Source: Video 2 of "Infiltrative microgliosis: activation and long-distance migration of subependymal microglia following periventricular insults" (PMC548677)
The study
The authors inject a high dose of rhodamine dye into the left lateral ventricle of adult C57BL/6 mice as a way to label microglia lying just beneath the ventricle lining, and study how these cells respond to damage near the ventricle or deeper in the brain.

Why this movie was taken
To watch labelled cells directly in living tissue after a distant injury. Mice received the dye and, 24 h later, a stab lesion on the right side of the forebrain that removes inputs to the left hippocampus, mainly its stratum oriens. Live slices (200-400 µm) were then filmed by confocal microscopy. Red is rhodamine dye; unlabelled cells are not visible. The field covers the stratum oriens and the subependymal region of the posterior lateral ventricle, but nothing is labelled in the frames. Single panel; each frame is a projection of 4 planes 10 µm apart, one every 3 min, 20× objective. No clock or scale bar. The exact dye and the time after injury are not stated for this movie.

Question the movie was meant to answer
Do the labelled cells change position or shape over time, and if so, is there any pattern in how and where?

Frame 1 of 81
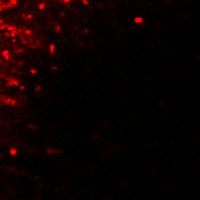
Microglia, the brain's resident macrophages, are the cells being filmed here. They normally survey tissue with fine, mobile processes and engulf debris; after injury, many shorten these processes, and some migrate. Rhodamine placed in the ventricle probably reaches them across the ependymal lining, or inside dying lining cells: a companion film of this study, described by its authors, shows labelled microglia extending processes toward dye-filled ependymal debris. The dye therefore marks where a cell was loaded rather than its identity, and ependymal cells, debris or other phagocytes could carry it too. The distant stab cuts axons that feed the left stratum oriens, whose terminals should then degenerate without a direct wound there. The experiment asks whether that degeneration draws labelled cells out of the subependymal zone, or only changes their shape.

At the start, labelled cells are concentrated in one crowded, hazy region, probably the subependymal zone, and they thin out into nearly unlabelled tissue, presumably stratum oriens. Several cells sit at the edge of this crowd and one compact cell lies far beyond it, perhaps an early migrant or one that took up dye locally. Most bodies look rounded or stubby, and one edge cell is elongated with a tapered end, as a polarised cell might be. Thin processes may be too faint to resolve, and one frame cannot show movement; slicing itself may also activate microglia.

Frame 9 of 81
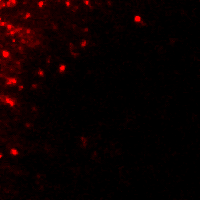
Some labelled cells are now migrating individually out of the subependymal crowd toward the presumed stratum oriens. The elongated edge cell shows how: it extends a process ahead, a second dye-filled swelling forms along it while the original body is still behind, and the two then join. By about 21 min the bulk of the cell is at the front with a thin tail trailing, and by 24 min it is round again, more than three body widths on. This stepwise cycle probably reflects actin-driven protrusion, followed by myosin contraction pulling the body and dye-loaded organelles forward.

Other cells go farther. A fainter, deeper-looking streak of a cell travels between five and six body widths outward in the 24 min, and another leaves the crowd's upper margin for about five, as a second, curved cell appears just behind it. Far beyond the isolated cell, a very dim cell covers about five body widths in 12 min, still heading away from the crowd. Most cells in the crowd and the isolated far cell barely move, which argues against slice drift. The outward bias fits attraction to degenerating terminals, but with no uninjured control here, slicing could also have triggered it.

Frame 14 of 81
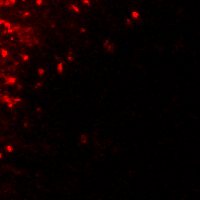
More microglia are joining the outward movement, but each starts and stops on its own schedule. The small edge cell just beyond the former leader advances about four body widths into presumed stratum oriens in 15 min. It dims and separates into two patches as it goes, perhaps because its dye-filled organelles spread along a stretched body, or because it moves out of the imaged depth. The former leader, meanwhile, stays in place and elongates.

Another edge cell rests for about 6 min, then stretches and slides outward, and a clustered cell extends a stubby process the same way. A dim curved neighbour instead shifts along the border and compacts, while a cell brightens within the crowd, perhaps by rising into view. Stationary cells share a slight shift back toward the crowd, so slice drift cannot explain the outward moves.

Such asynchronous stop-and-go suggests each cell switches its own motility on and off, with an outward bias. Far out, a dim cell that began nearer the crowd closes on the isolated cell, covers nearly three body widths in the last 3 min and ends beside it; having been seen apart first, it is a second cell rather than the isolated cell's process. The very dim cell that had raced past earlier slows almost to a stop.

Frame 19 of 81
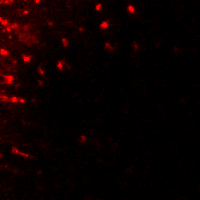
The microglia keep advancing in relays: new cells set off while the previous fast mover stalls, its two dim patches still in place. The elongated cell at the upper edge jumps outward, rounds up and slows, covering between five and six body widths in 15 min. The neighbour behind it barely moves for about 9 min, then follows.

A resting cell farther along the border shows the protrusion phase most clearly. It is compact for about 6 min, then spins out a thin, beaded process about two body lengths long toward the presumed stratum oriens. Its body thins meanwhile, so dye-filled organelles are probably moving into the process. A clustered cell likewise resolves into a row of swellings pointing outward.

The dim cell beside the isolated far cell moves steadily away, by about four body widths, while the isolated cell itself creeps about one body width the other way. One border cell moves along the edge and slightly back, more than the slice's drift. Outward travel is therefore a bias, compatible with a graded attractant, but not an obligatory course.

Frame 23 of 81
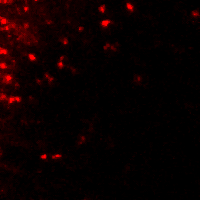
The cell that had spun out the beaded process now converts that protrusion into travel. Its rear barely moves for 3 min, then speeds up along the process while the front keeps advancing, so by 12 min both have shifted between four and five body widths outward as paired swellings. The thin bridge between them is now almost dark. Probably myosin contraction is driving dye-filled contents forward in a stretched cell, although two cells in tandem remain possible.

Protrusion does not always commit a cell to moving. The clustered row of swellings shortens without advancing, and another border cell stays put while an arm-like extension forms and a faint patch slides outward. Its neighbours do advance, one after resting 6–9 min.

Far out, the dim cell that left the isolated one is the fastest steady traveller: it covers between five and six body widths in 12 min on an oblique course, more along the crowd's border than straight away from it. Another cell enters from outside the field after 9 min. Once in presumed stratum oriens, cells may follow local cues or search, so a single outward gradient is too simple.

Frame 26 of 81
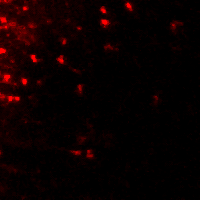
Microglia remain highly motile, but their headings diverge. The paired swellings travel between five and six body widths outward in 9 min, half of it in the first 3 min. They keep roughly constant spacing, shift sideways independently, and the rear one forms its own tapered tail. I therefore now favour two cells in tandem over the single stretched cell proposed earlier, perhaps sharing a path or cue.

An edge cell first draws its beaded shape into a compact body, barely advancing, then moves outward at more than two body widths per 3 min. This probably reflects retraction of side extensions before one front dominates. In the crowd, one cell comes up against another, and 3 min later a bright cell stands about two body widths outward; which of them left is unclear.

Far out, one dim cell continues away from the crowd, whereas the recent entrant heads back toward it, by about four body widths, leaving a faint extension behind. Nearby bright cells hardly move, so these opposing paths reflect individual migration rather than drift, and argue for local cues or searching within the tissue.

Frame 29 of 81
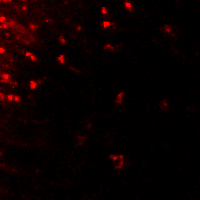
Microglia far from the crowd keep migrating outward, and travelling in company does not fix their spacing. The tandem swellings both advance fast for 6 min. The front one then nearly stalls and spreads across its path, while the rear one slows less and closes in, so the two now form one hooked outline. This could be a follower catching its leader, or the contracting rear of one stretched cell. The joining makes my earlier preference for two cells less secure.

The solitary edge cell, now a single compact body, covers between six and seven body widths in 9 min, slowing in the last 3 min. It needs no partner or long visible process to move steadily. By contrast, a bright cell at the crowd's margin steps out by about one body width in 3 min, then slows beside a dim patch, its own front or a neighbour.

Farther out, the two dim cells still head in opposite directions, more slowly, while a cell near the crowd stretches back toward it. Most bright cells again stay put.

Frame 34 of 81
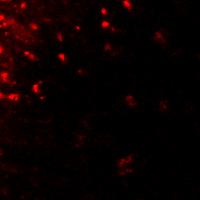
Outward travel largely pauses over these 15 min, and the leading microglia mostly change shape instead. The solitary edge cell advances about one body width in the first 3 min, then nearly stalls, dims and broadens with a side lobe. The hooked pair closes within 6 min into a patchy ring around a dark centre, then creeps outward about one body width in all. This could be one spread cell with dye-filled organelles around its nucleus, or two cells wrapped around unlabelled material. Such pauses may be for sampling or engulfing debris, but no uptake is visible.

At the crowd's margin, a cell retracts one beaded process as it sends out another, whose bead stands off from the body by about 9 min. The body itself barely advances, suggesting competing fronts. A dim, streak-like cell farther out draws into a compact body at its outer end, as expected if a tail retracts.

One far cell drifts steadily back toward the crowd by over a body width, so motility continues without a shared heading.

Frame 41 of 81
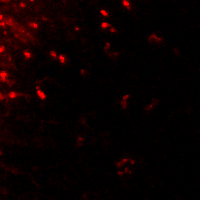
The microglia near the crowd now show how choosing one front turns into travel. The margin cell with competing fronts settles on the outward one: over the first 9 min its body lengthens toward the bead, which hardly moves, then merges with it, and by 21 min a compact body lies there, about one body width on, trailing a dim swelling from which a faint line is beginning to curve away. An anchored tip with contraction behind it would explain the advance. A clustered neighbour instead draws its outward lobe in and stays put, while a bright cell near it rounds up and extends a faint, thin process outward.

Another border cell moves about three body widths along the border toward a stationary neighbour. Near contact, it veers to the neighbour's crowd-facing side within the last 6 min, and the two remain distinct, possibly through contact avoidance.

Far out, the ring rearranges without advancing, and one dim cell stretches and moves about two body widths back toward the crowd. Nearby bright cells barely shift, so this is migration rather than drift. The outward bias looks weak here, favouring local searching.

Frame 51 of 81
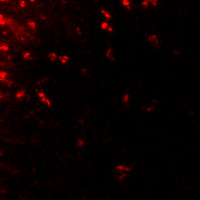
Microglia mostly reshape in place during these 30 min, with only short outward advances near the crowd. The clustered cell that had extended a thin process now follows it: its body moves just over one body width along that line, mainly in the first and last 6 min, and the process fades. A tested path can therefore become travel, probably through contraction behind a forward grip. The margin cell that had just moved instead lengthens outward while its rear stays put. From that rear, a faint, beaded arch some four body widths long curves around unlabelled tissue and persists. It is probably the cell's trailing process, though a second, dimmer cell touching it could look the same.

Two adjacent border cells stay close without merging or separating, so contact avoidance now looks less likely. The outer one resolves into three bright spots, probably regrouped dye-filled organelles.

Farther out, the ring loses its open centre within about 9 min and becomes a bar and a patch. A rearranging cell or pair explains this better than a lasting wrap around debris. Another cell compacts without travelling, and one or two bright cells enter from outside the field, so recruitment or local roaming continues.

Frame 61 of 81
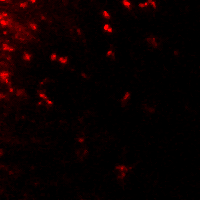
Outward migration continues in one dim microglial cell, while most brighter cells reshape in place. The dim cell becomes clear just outside the crowd by 6 min, travels about four body widths by 24 min, then covers about as much again in the last 6 min, ending just past a resting cell. It can be followed at nearly every step, so movers are still setting out late, and its resting neighbour's stillness rules out drift.

Near the border, two cells come into contact. A clustered cell extends a process outward while the bright contents of the cell below shift between one and two body widths back toward the crowd; the two meet by about 18–21 min as a beaded chain, leaving a dim patch at the lower cell's former site. The lower cell is probably withdrawing its rear or moving dye-filled organelles, but the bright bead now at the junction could belong to either cell.

The margin cell breaks up into separate bright spots, and its faint trailing arch thins as the bead at the arch's far end brightens. The two adjacent border cells compact but stay distinct. Farther out, a curved cell rounds up, and the former ring's bar and patch rejoin into one branched outline without travelling. Rejoining supports one rearranging cell, though a touching pair remains possible.

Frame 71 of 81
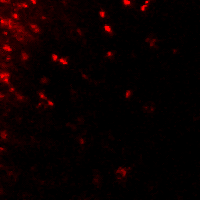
The late-setting microglial cell keeps moving outward, then stops on its own. It covers about three body widths in the first 6 min beyond the resting cell and slows over the next 9 min. After between four and five body widths in all, it stays as a dim patch a few widths from the former ring. Its burst-and-stop course suggests motility is still being switched on and off, perhaps by local cues; the cause of the stop is not visible.

The margin cell's trailing arch comes apart: its link to the cell fades by about 12–15 min, while the bead at its far end gathers into a compact spot, brightest at about 24 min, which then dims and spreads without moving off. Dye may have drained to the tip of a thinning process, a fragment may have been left behind, or a separate small cell may have rounded up.

The former ring contracts its branched outline and reopens a dark centre by 21–30 min without travelling. This recurring shape favours one rearranging cell over lasting engulfment of debris. Farther out, an elongated cell loses its tail and another drifts half a body width back toward the crowd. The adjacent border pair is briefly bridged but separates again. A bright cell appears at the field's edge in the last 6 min, entering sideways or from depth.

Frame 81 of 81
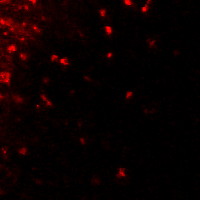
Microglia at the field's edge and in the crowd are still switching motility on, four hours into filming, while those farther out mostly reshape. The cell that had just appeared at the edge makes the one long move: it changes shape in place for 15 min, stretches into two bright parts in the next 3 min as its old site empties, and then runs outward, compact again by 24 min. It covers between three and four body widths in the last 15 min, slowing at the end. A separate pair of spots beside its path stays put, so these are probably not its source.

One crowd cell completes a shorter protrusion-and-contraction cycle: it pushes a lobe outward by 6 min while its body stays put, remains stretched until about 21 min, then gathers at the front by 24–30 min, a net gain of under one body width. Nearby, a bead closes on a dim patch and merges with it by 15 min, as expected of a retracting rear, though a second cell is possible.

The former ring closes again without travelling, and the border pair stays distinct. Overall, the movie shows individual, intermittent migration, biased outward near the crowd but variable farther out. This fits recruitment by degenerating terminals, but does not identify the cue or exclude slicing effects.

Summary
Microglia beneath the ventricle lining probably take up injected rhodamine, directly or with dye-laden ependymal debris, and individual labelled cells then leave the crowded, presumed subependymal zone for the presumed stratum oriens. At 0 min, almost all bright cells lie in or beside the crowd. Between about 3 and 84 min, successive cells set off outward. The clearest movers extend a process, dye-filled swellings enter it, and the rear catches up, probably through actin-driven protrusion and myosin contraction; others travel as compact bodies. The longest traveller, a dim cell that passes the isolated far cell, covers more than sixteen body widths in 45 min. By about 75–84 min several cells occupy tissue that was nearly unlabelled, including the hooked cell or pair that came from a resting border cell, and the brightly labelled area there then stays roughly level.

From about 84 to 150 min travel largely pauses and cells reshape in place. A few still move: a dim cell travels outward at about 150–195 min, and a cell at the field's edge moves between three and four body widths outward in the last 15 min. Degenerating terminals probably supply a cue, since microglia migrate to injured neurons in other hippocampal slices [PMC3398896], but no cue is visible here. Slicing could also activate these cells.

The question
Yes, labelled cells change both position and shape. Movement is individual, intermittent and biased outward near the crowd, clearest between frames 1 and 29. Frame 19 shows a beaded process reaching outward; frame 29 shows displaced cells well beyond the original border. Headings vary farther out, where some cells move along the border or back toward the crowd, and from frame 34 onward reshaping dominates. Drift is not the explanation: the crowd creeps by only about one body width, opposite to the outward movers, and many neighbours stay put.

The movie answers the descriptive question clearly for motility and partly for pattern. It cannot show that the distant lesion causes the bias, because there is no uninjured control. The study's inactive-protein control film is of another region and experiment, with very few labelled cells, so it cannot stand in for a sham lesion. Depth movements and crossing paths also limit tracking.

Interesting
1. Protrusion does not commit a cell to travel: some processes are followed by the body, others retract or come apart. Reactive microglia in slices from prion-infected mice likewise send out several processes and move the body along some while others retract [PMC12782555]. Cells may test paths before contracting behind one. I am fairly confident of the behaviour, less of the mechanism. Membrane-labelled microglia, imaged faster with and without myosin inhibition, would test it.

2. Outward travel falls after about 84 min while reshaping continues. Cells may have reached their target or lost a gradient, but slice decline or light damage could do the same; microglial processes move more slowly beyond 4 h after slicing [PMC11604457]. I am moderately sure of the slowdown. Compare sham and lesioned slices, vary light exposure, and block P2Y12 or chemokine receptors.

3. The fastest cells seem too fast for most reported microglia. Even if a body is only 7 µm wide, the longest traveller averages over 150 µm/h, against about 13–36 µm/h quoted for mobile microglia [PMC12782555]. Unusually motile microglia, infiltrating leukocytes that took up dye, or an error in the stated frame interval could explain this. I have moderate confidence in the mismatch, since this movie has no scale bar. Calibrated imaging with microglial and blood-leukocyte markers would settle it.

4. One migrating cell or close pair stops, then forms a ring that opens and closes repeatedly (about 84–240 min). It may be rearranging organelles around a nucleus; in a companion 40× film one labelled cell also becomes a dark-centred ring. Alternatively, it may be reversibly enveloping a neuron, as mobile microglia do in prion disease [PMC12782555]. I slightly favour one cell, with low confidence. Nuclear, lysosomal and neuronal labels would separate these possibilities.

